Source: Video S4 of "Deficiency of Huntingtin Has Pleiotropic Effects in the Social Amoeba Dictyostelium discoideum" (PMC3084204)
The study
The authors disrupt hd, the single Dictyostelium ortholog of the human Huntington's disease gene, in the haploid AX3 strain, and compare the mutant with its parent during growth, starvation and multicellular development. Starvation is the usual trigger for development in this social amoeba.

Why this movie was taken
It follows the early hours of development in hd-null cells; a companion movie shows wild-type cells. Cells were starved submerged in KK2, a non-nutrient, low ionic strength phosphate buffer; the text gives a plating density of 100,000 cells per square cm. The text describes this movie as without added calcium or magnesium. Single panel, brightfield, greyscale, with no fluorescent marker. Images were taken every 15 s over 8 h; the clip is said to represent the time between 5 and 6 h. It has 182 frames, about 45 min at that interval, so the exact start and end within that hour are unsure. No clock or scale bar is visible in the two frames checked.

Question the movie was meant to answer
How do starved hd-null cells move, signal and arrange themselves relative to one another over this period?

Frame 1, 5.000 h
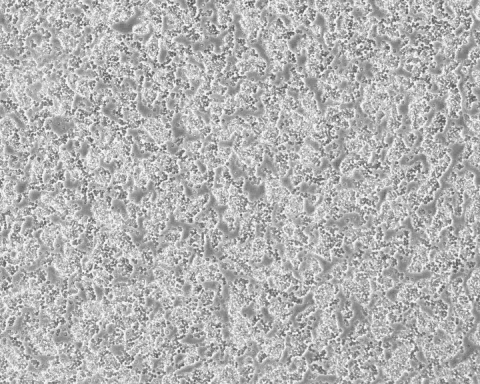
These are thousands of starving hd-null amoebae, haploid cells without huntingtin, lying under a nutrient-free buffer. In wild-type Dictyostelium, starvation switches on genes for a cAMP relay: adenylyl cyclase ACA makes cAMP, the receptor cAR1 detects it, and secreted phosphodiesterase clears it between pulses. Each cell that senses a pulse moves toward its source and releases more cAMP, so waves travel outward while cells travel inward. Waves come first; elongated cells then join head to tail into streams, held together by developmentally regulated adhesion proteins such as the glycoprotein csA. The movie tests how much of this program hd-null cells can carry out without added calcium or magnesium, ions that can support adhesion and motility.

At this point the mutants form a crowded, patchy layer. Most cells look small and rounded, touching in irregular clusters and short chains around bare pockets of substrate, and I see no aligned streams or aggregation centre. The lack of streams is not yet abnormal, because wild-type cells in the companion movie also start without them. The patchiness does differ: the wild-type layer starts far more even. Clustering here could reflect cell-cell adhesion, weak grip on the substrate or simply uneven settling. One frame cannot show whether they move or signal; coordinated shape changes sweeping across the layer, as in the wild-type companion, would be evidence of relay.

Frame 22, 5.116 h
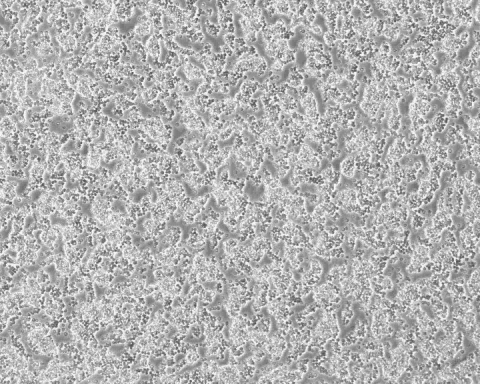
The hd-null amoebae are active but going nowhere together. Over five to seven minutes, cells shuffle at the edges of their clusters, so the bare pockets change outline. Many of those pockets remain recognizable in place, so the clusters have made little net progress. Gaps both widen and narrow, but cells vacate slightly more substrate than they cover, so neighbours are drawing together a little within their patches rather than aggregating.

In other work, the interval between cAMP waves shortens toward 3 to 4 minutes as aggregation nears, and cells at the wave front reach about 7 µm per minute [PMC10027319]. In the wild-type companion, shape waves cross the field about every three minutes, so this interval should span nearly two. I see no band of elongating cells crossing the mutant layer and no shared direction, which argues against the roundness being only a pause between pulses. Relay may be absent, weak or out of step between patches. Alternatively, the cells may sense cAMP but fail to polarize or grip the substrate in this ion-poor buffer. Brightfield alone cannot separate these.

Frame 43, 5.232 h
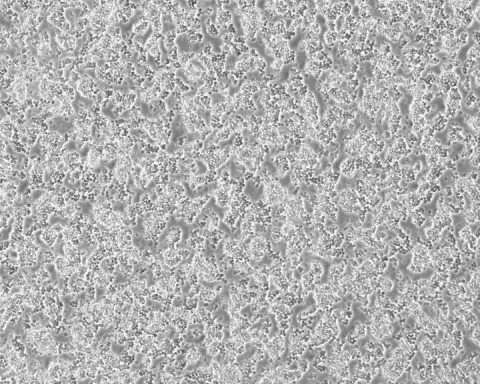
The hd-null amoebae keep rearranging within their own neighbourhoods, and in a few places they seem to be drawing into tighter groups. Around some rounded clusters, cells pull back from their neighbours over several minutes, leaving a crescent of bare substrate along the cluster's edge. Elsewhere cells spread into gaps and narrow them, and many older pockets stay put, so there is still no net flow toward a centre.

These groups shift as loose units, which suggests that cells hold one another at least weakly. In wild-type cells, csA contacts do not need calcium, whereas those made by the earlier adhesion protein DdCAD-1 do; blocking DdCAD-1 adhesion with EDTA also severely reduces csA expression [PMC3316131]. Contacts here could therefore be weak on both counts if calcium is scarce. Poor grip on the substrate could also let cells bunch.

By now the wild-type companion has passed about three shape waves, yet none crosses the mutant layer, so a pause between pulses is no longer a good explanation. Weak relay and failed polarization both remain possible.

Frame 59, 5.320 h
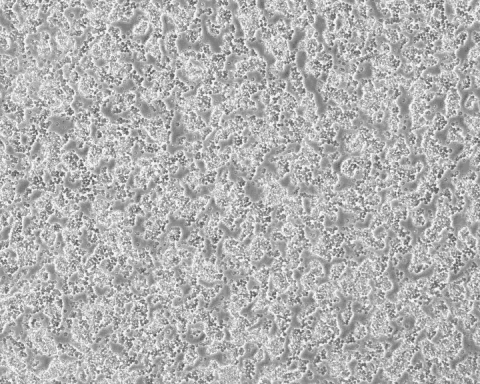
The hd-null amoebae remain in the same stalled state: cells jostle within their clusters but do not travel. Over about five minutes a wild-type cell crawling at its typical speed could cover several cell diameters, yet bare pockets only a few cells wide stay open, with the cells around them mostly shifting along the rims. A few gaps widen and others close, with no common direction, and the rounded groups noted earlier have neither grown steadily nor drawn in distant neighbours.

That persistence suggests that movement itself is limited, since even without cAMP relay, vigorous random crawling should erase such small gaps. Cells probably extend little stable front, or grip the substrate too weakly to pull themselves forward, while contacts with neighbours may also hold them in place. Swelling in this dilute buffer, if the mutants regulate water poorly, could add to the rounding. I still see no shape wave, but cells that cannot polarize might not reveal one, so relay itself remains untested.

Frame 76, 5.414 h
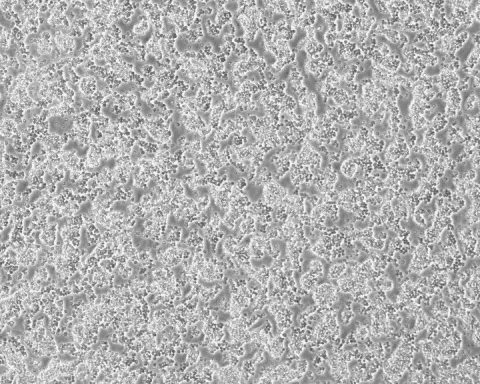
The hd-null amoebae are still rearranging only locally, but a few patches now look more compact. Near one long-lived bare pocket, a ring-like cluster has tightened over these four to six minutes, and elsewhere a few groups have taken on rounder, better-defined margins. Cells vacate more than twice as much substrate as they cover, so the layer as a whole is opening slightly. Most pockets stay in place with modest changes at their rims, and distant cells do not stream in.

This slow rounding is what I would expect if cells hold one another more firmly than they hold the substrate, so a patch draws in its edges without needing a chemical signal. Very local attraction to secreted cAMP could look similar. The interval is long enough for at least one wild-type wave, and no travelling band of shape change appears, so long-range coordination still lacks support.

The cells inside clusters also barely change places, unlike wild-type cells in the companion movie, whose positions are almost completely reshuffled within four minutes. Movement is therefore limited within patches and not only at the rims of gaps.

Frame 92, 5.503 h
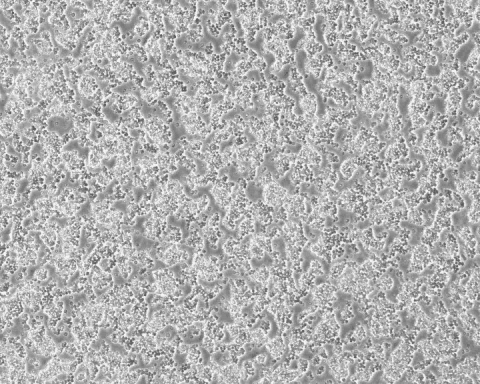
The hd-null amoebae keep sorting into small, local groups, and this reshapes the layer slightly without moving it toward any shared centre. One previously ill-defined patch gathers into a rounded group with a distinct margin within about three minutes and then holds that shape. Nearby, cells draw apart so that separate gaps lengthen into a curved channel, and several other pockets widen. Some rounded groups elsewhere lose their outline against their neighbours, so the compaction I noted earlier is not a steady, one-way process.

That reversibility suggests loose contacts that cells keep making and breaking, probably driven by actin-based shape changes, rather than committed aggregates. Cohesion combined with weak substrate grip could explain it. Short-range cAMP attraction remains possible, but neighbouring groups change at different times and in different directions, and no travelling band of elongating cells links them. Coordination therefore still appears confined to a few cell diameters.

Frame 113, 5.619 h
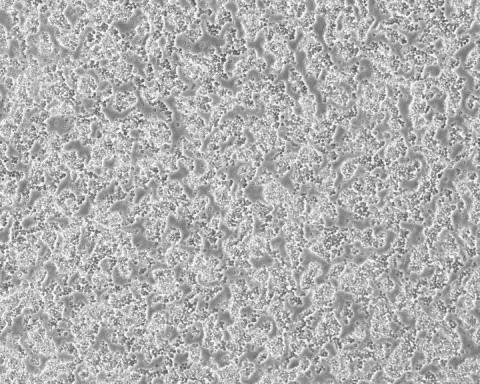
The hd-null amoebae open gaps somewhat faster than they close them, so the layer loosens slowly without aggregating. In one patch, cells that had loosely bordered a gap gather into an oval group within about four minutes. The group then keeps its margin while the bare crescent beside it lengthens into a channel. Elsewhere another oval group separates from its neighbours, while near the middle of the layer cells shift along the rims of a winding channel without filling it.

Cells do cover some bare substrate elsewhere, so they, or the cohesive sheets they form, can still advance. The advances are only about a cell or two deep, however, so movement is slow rather than absent. Long-lived pockets may persist because cohesion at their rims balances cell spreading, though this is a guess. The new groups form at separate places without drawing in distant cells, and no travelling shape wave passes in a time that would hold at least one in wild-type cells. Weak or purely local cAMP signalling fits, but cells that respond poorly to a normal signal would look similar.

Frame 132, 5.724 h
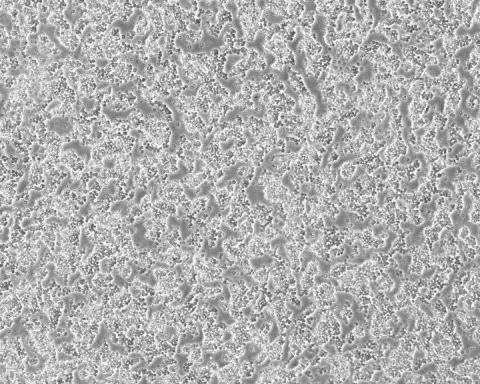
The hd-null amoebae keep remodelling their patches but still form no shared centre. In one patch, cells withdraw over the first two to three minutes, opening a bare crescent that then persists. Nearby, cells narrow the gap around a ring-like group until its margin is less distinct. Other groups and pockets hold their positions, so opening, filling and stasis coexist within short distances.

That mosaic is better explained by a local balance between cell contacts, substrate grip and actin-driven spreading than by a pulse from outside, which should make neighbouring patches respond in sequence. In the time elapsed, the wild-type companion passes its series of waves and is already drawing into aligned streams; the mutants show neither. Both coordination and movement fail: there is no shared direction, and individual cells shift less than half as far over two minutes as wild-type cells do. Delayed or weak cAMP relay, poor polarization, or both could cause this. Applying cAMP pulses would test whether they can respond. Ion scarcity is a strong candidate, because the companion movie in which hd-null cells receive 1 mM calcium shows regular waves followed by short streams.

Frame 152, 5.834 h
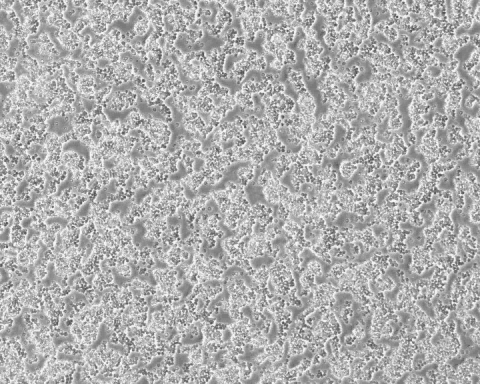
The hd-null amoebae keep shifting the balance between contact and spreading patch by patch, still without a shared direction. Near the middle of the layer, cells part over several minutes so that neighbouring gaps join into a longer bare channel. Beside one persistent group, the bare crescent extends into an arch around its margin, while elsewhere cells encroach on a pocket and narrow it. Many other pockets hold their positions.

The gradual joining of gaps suggests that cohesive cells retract together once a weak bridge between patches gives way, probably through actomyosin tension. Local chemoattraction could also draw them apart, but neither forces nor cAMP are visible. I see no travelling shape wave or streams, so long-range relay remains unsupported.

These local openings add up. Bare substrate has roughly doubled since the start, through more gaps and longer ones, so the layer is slowly coarsening into better-separated patches.

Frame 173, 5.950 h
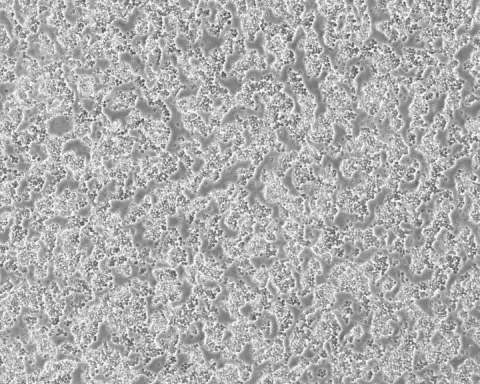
The hd-null amoebae continue exchanging neighbours and reshaping patches, with no sign of committing to aggregation. Near the middle of the layer, cells part around an oval group, leaving a new curved gap, while others encroach on the adjacent bare pocket and narrow it. A nearby rounded group keeps a sharp margin where it faces bare substrate but loses its outline where neighbours press against it, and just beyond it cells draw apart into a longer bent channel. The round pocket and its neighbouring crescent, by contrast, persist with modest rim changes.

Groups therefore remain able to join on one side while separating on another, consistent with reversible adhesion and actin-driven spreading. Opening again exceeds closing, and this interval brings some of the largest new gaps so far, so patches are pulling apart from one another even as they fail to gather. I see no head-to-tail streams or travelling shape wave, so delayed or weak relay and poor polarization both remain plausible.

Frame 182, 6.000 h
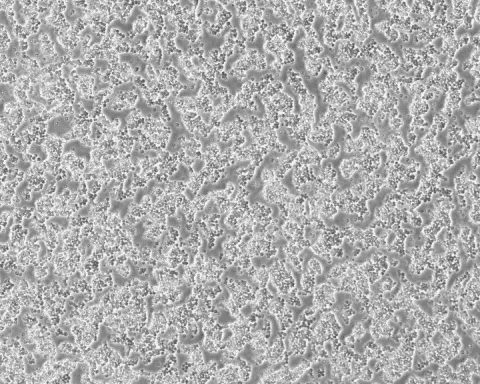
The hd-null amoebae reach the last frame as a patchwork of small groups that keep reshaping without aggregating. Over these two to three minutes, the long-lived round pocket and its neighbouring crescent both stay open at nearly the same size, with only small shifts along their rims. Cells narrow a few gaps elsewhere, including one beside the oval group near the middle, and most surrounding gaps barely change. The stability of the largest pockets fits a balance between cohesion and spreading at their rims, but a patch of substrate that cells grip poorly would look the same.

The layer is not quite as it began. Bare substrate now covers two to three times its starting area, in more numerous and longer gaps, so cells have slowly drawn into better-separated patches. No streams, shared centre or travelling shape wave accompany this, so it looks like local coarsening and not early aggregation. Delayed development, weak relay and poor polarization in this ion-poor buffer all still fit, and later frames could separate delay from a lasting block.

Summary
In wild-type Dictyostelium, starvation normally sets up a cAMP relay: cells sense a pulse, move toward its source and release more cAMP, then elongate and stream head to tail. These hd-null amoebae showed none of that visible organization. At 5.000 h they formed a crowded, patchy layer of mostly rounded cells. Throughout, cells reshaped cluster edges and shifted only short distances, with no common direction. One ring-like group stood out by 5.320 h and kept its margin toward bare substrate to the end, although neighbours joined it on another side. Elsewhere, cells isolated an oval group and opened an arch-shaped gap by 5.834 h, and both persisted. Near the middle, gaps had joined into a longer channel by 5.834 h.

The main net change was slow coarsening. Cells vacated substrate faster than they covered it in most intervals, so bare area rose two- to threefold and distinct gaps went from about 40 to nearly 100. Stronger cohesion between cells than grip on the substrate probably explains this. At 15 s per frame the clip spans about 45 minutes, so the labelled times are approximate.

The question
The movie answers most of this when read beside its companions. Arrangement: hd-null cells remain in small, irregular clusters that become better separated, without streams or a shared centre. Movement: dot-like cells shift less than half as far over two minutes as wild-type cells, with almost no net drift, and after four minutes the cell pattern is still largely recognizable, whereas the wild-type pattern is almost fully reshuffled. Crowding makes single-cell speeds only approximate. Signalling: wild-type cells pass shape waves about every three minutes and later stream; here no wave stands out, and any would have to be about a twentieth of the early wild-type strength or less. Shape waves are an indirect sign of cAMP, so poorly polarized cells might relay without showing one. Adding 1 mM calcium restores waves and short streams in hd-null cells, which shows that the relay machinery can work and that divalent ions limit it. The companions are single movies, so how much each defect varies between experiments is unknown.

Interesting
1. The layer coarsens steadily without any wave. With calcium plus EGTA, by contrast, hd-null cells look rounder and their gaps shrink slightly. An EGTA-sensitive contact, perhaps DdCAD-1, may therefore pull patches together here on residual ions. Confidence is high for the coarsening and low for the cause. Measure gap area over the full 8 h across ion doses, and disrupt DdCAD-1 or csA.

2. Cells jiggle but do not travel, and calcium restores travel along with the waves. Either ion-starved cells crawl poorly, or they crawl poorly because no wave stimulates them. Confidence is moderate for the deficit and low for its order. Track sparsely labelled cells with a cAMP reporter, give uniform cAMP pulses without calcium, and mix mutants with wild-type cells.

3. Some pockets survive almost throughout while nearby gaps change. The long-lived round pocket even ends about a third larger, and roughly two thirds of the initially bare area is still bare at the end. Persistence is clear; its cause is not. Local substrate properties or balanced cohesion and spreading could explain it. Image the same sites after washing and replating, and sever pocket rims with a laser to test for tension.

